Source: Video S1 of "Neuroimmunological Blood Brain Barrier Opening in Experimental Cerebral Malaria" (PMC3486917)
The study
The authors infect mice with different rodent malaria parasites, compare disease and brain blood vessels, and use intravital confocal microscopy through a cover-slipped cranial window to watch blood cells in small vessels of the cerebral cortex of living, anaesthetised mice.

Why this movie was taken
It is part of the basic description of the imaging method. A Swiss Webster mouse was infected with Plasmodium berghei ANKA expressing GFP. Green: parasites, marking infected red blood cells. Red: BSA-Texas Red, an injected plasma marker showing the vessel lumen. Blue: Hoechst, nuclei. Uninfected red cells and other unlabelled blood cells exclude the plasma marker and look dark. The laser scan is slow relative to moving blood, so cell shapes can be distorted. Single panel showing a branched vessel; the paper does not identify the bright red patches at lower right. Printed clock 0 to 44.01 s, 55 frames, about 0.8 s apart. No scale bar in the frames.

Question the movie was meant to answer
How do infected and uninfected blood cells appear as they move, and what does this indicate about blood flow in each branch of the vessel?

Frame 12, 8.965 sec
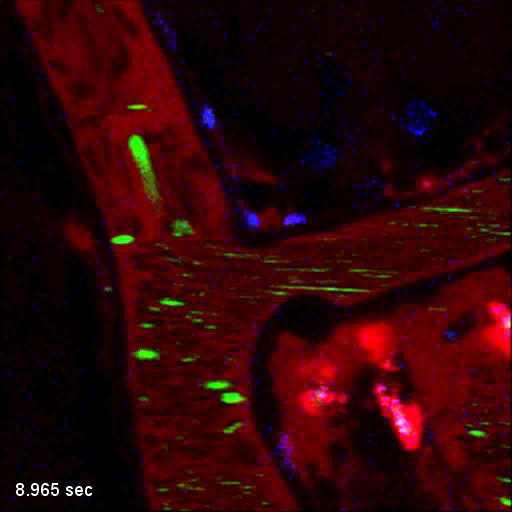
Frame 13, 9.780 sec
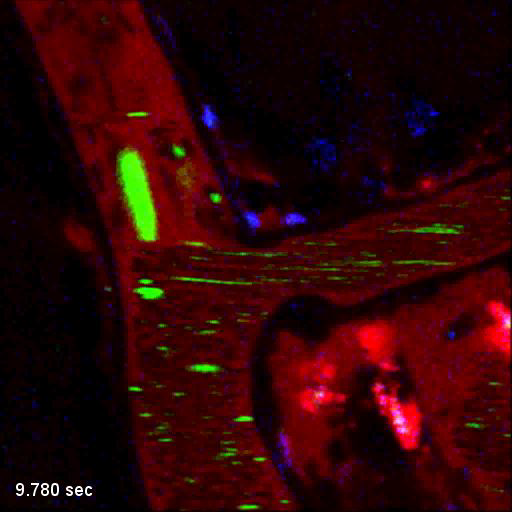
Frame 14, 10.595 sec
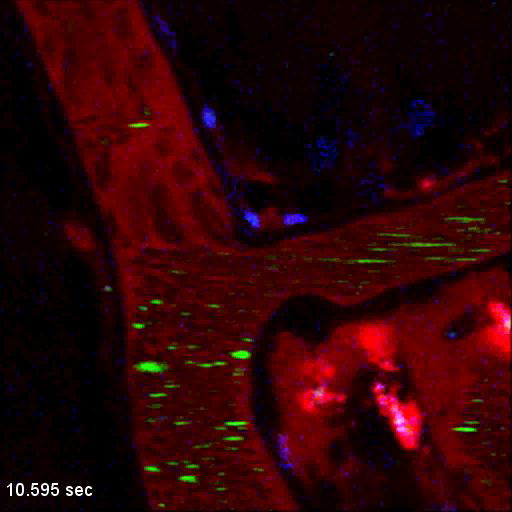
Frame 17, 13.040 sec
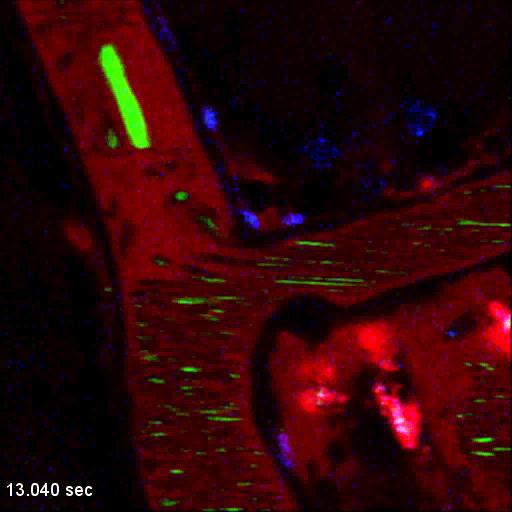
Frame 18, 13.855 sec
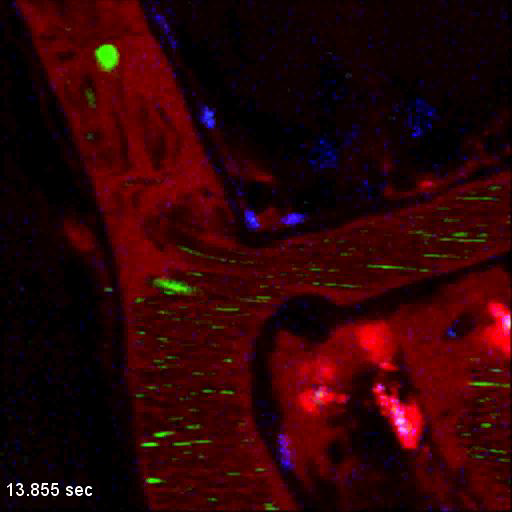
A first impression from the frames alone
A recurrent mid-lumen infected cell seems to drift away from the junction. Seen: an infected profile in one oblique lane lies in mid-branch at 8.965 to 12.225 s, higher at 14.670 to 18.745 s, and at the upper edge of view at 19.560 to 22.005 s. Two round, post-surge views can be compared at similar pulse phase, and the 19.560 s one is farther from the junction than the 13.855 s one. Inference: if this is one cell, its average motion in this period was retrograde, not merely zero as my notes said. The flat views alone cannot prove this, because all lie within the range covered by the 13.040 s streak. Net reversal could carry infected cells from the confluence into a branch that otherwise seems to drain.

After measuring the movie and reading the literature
One rocking infected cell shifts from junction
In a slow branch of a brain vessel, one malaria-infected cell rocks back and forth by more than three cell widths with each pulse and, over about six seconds, probably ended up slightly farther from the junction, while the other cells that could be followed went the other way or wandered.

One infected cell in the upper branch rocks with the pulse and probably ended several seconds farther from the junction. This is 1 of 4 cells that could be followed; the other three did not move upstream in their main windows, so the branch as a whole did not reverse.

The tests that would settle it could not be run. The cell gives only two round views at like phase, so no drift could be fitted, and its stroke from beat to beat is unknown. No second mid-lumen cell could be tested, and the paper's other opened movies have no suitable cell.

The lane itself is real. A large bright infected cell holds one position across the lumen in all nine frames from 17 to 25. The edge views in frames 26-28 are narrower, dimmer and partly in another lane, and should be dropped.

Most of the apparent movement is a scanning effect. Dark lines cross the branch every ~215 ms, consistent with a heartbeat (inference). Flat views of the cell sit within a few rows of these lines. They show where the scan met the surge. Between surges the cell runs ~23 um toward the junction (frame 17); its return in the surge is inferred.

Comparing like with like, the cell lies at row 56 in frame 18 and row 15 in frame 25, each shortly after a surge: 41 px in 5.7 s, about 2 um/s upstream. Surge timing holds with the cell's lane masked, and static tissue moves by about 1 px at most. In frame 22 the cell is still fast at row 53, already beyond its earlier resting row. With scaled beat scatter, 94% of draws remain upstream; allowing for identity and wandering I put a real net displacement at 68%.

Much speaks against a wider claim. A wall infected cell went toward the junction in frames 5-12, and a dark wall cell did so in frames 20-24. A third wall cell showed no trend in frames 26-43, but its baseline then seems to shift upstream by 20 px or more by frames 45-48. Slow wandering in either direction under a near-zero mean is the simplest account. Opposed lanes at the same moment would suggest recirculation, but that is one cell against one. No infected cell was seen entering from the confluence, and the cause is untested.

The paper calls this branch only slower. Pulsatile venules under anaesthesia and occasional reversal in capillaries are known; theory allows slow drift in oscillating flow. What remains is a modest new case. Fast line scans along the branch would settle it.

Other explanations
(1) A larger stroke in the frame 25 beat, no net displacement (~0.22): the shift is under half the ~90 px stroke, and scaled scatter is +/-27 px. Against: post-surge wall positions repeat within ~8 px in frames 26, 30, 36, 37, 38 (78, 73, 70, 70, 71) and frame 22. But this scatter was measured after the window, in another lane, and later baselines wander more.
(2) Different cells in the lane (~0.1): against, same column and size in frames 17-25, one large lane profile per frame. Preferred, with loss of focus, for frames 26-28.
(3) Scan artefact alone: explains flat and long shapes and moving flat rows; not two like-phase round views 41 px apart.
(4) Stage or tissue drift: excluded at this size, at most ~1.2 px.
(5) Delivery of infected cells from the confluence into the branch: 0 cells seen to enter; not shown.

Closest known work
Nearest: PMC9191662 (opened in passages), kilohertz two-photon imaging of mouse cortex: anaesthesia raises venule pulsatility, and flow in some capillaries occasionally reverses. Same: pulsation and reversal in cortical microvessels. What is left as new: one infected cell in a ~30 um slow branch rocking ~23 um per pulse with a small net shift.
PMC4256476 (opened in passages): same disease and a shared line of work, restricted venous flow from leukocyte arrest; no oscillation or retrograde motion in matched passages.
PMC10944460 (opened, word search): reduced flow in draining veins; no match for reversal or retrograde.
PMC10359023 (opened in passages): theory of slow recirculation and net drift in oscillating channel flow; no blood.
PMC3561179 (opened, word search): placenta; no oscillation match.
PMC7214844 (abstract only): pulsatile small cortical veins in humans.

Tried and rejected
Cross-correlation of dark-cell texture at matched phase: most peaks within the random-pair range (95% at 0.59) or at the search limit; it also did not find a visible case, so it says nothing either way. Flat views as positions: they follow the surge. Frames 26-28: width, brightness and column do not fit. Streaks of frames 12-13 as this cell: columns 58 and 41, beside the flat view. A second mid-lumen cell in frames 49-54 as replicate: columns 78, 68, 64, 57, not one lane. The claim in my first draft that a wall cell proves zero drift: too strong, since the window stopped at frame 43 and later frames shift.

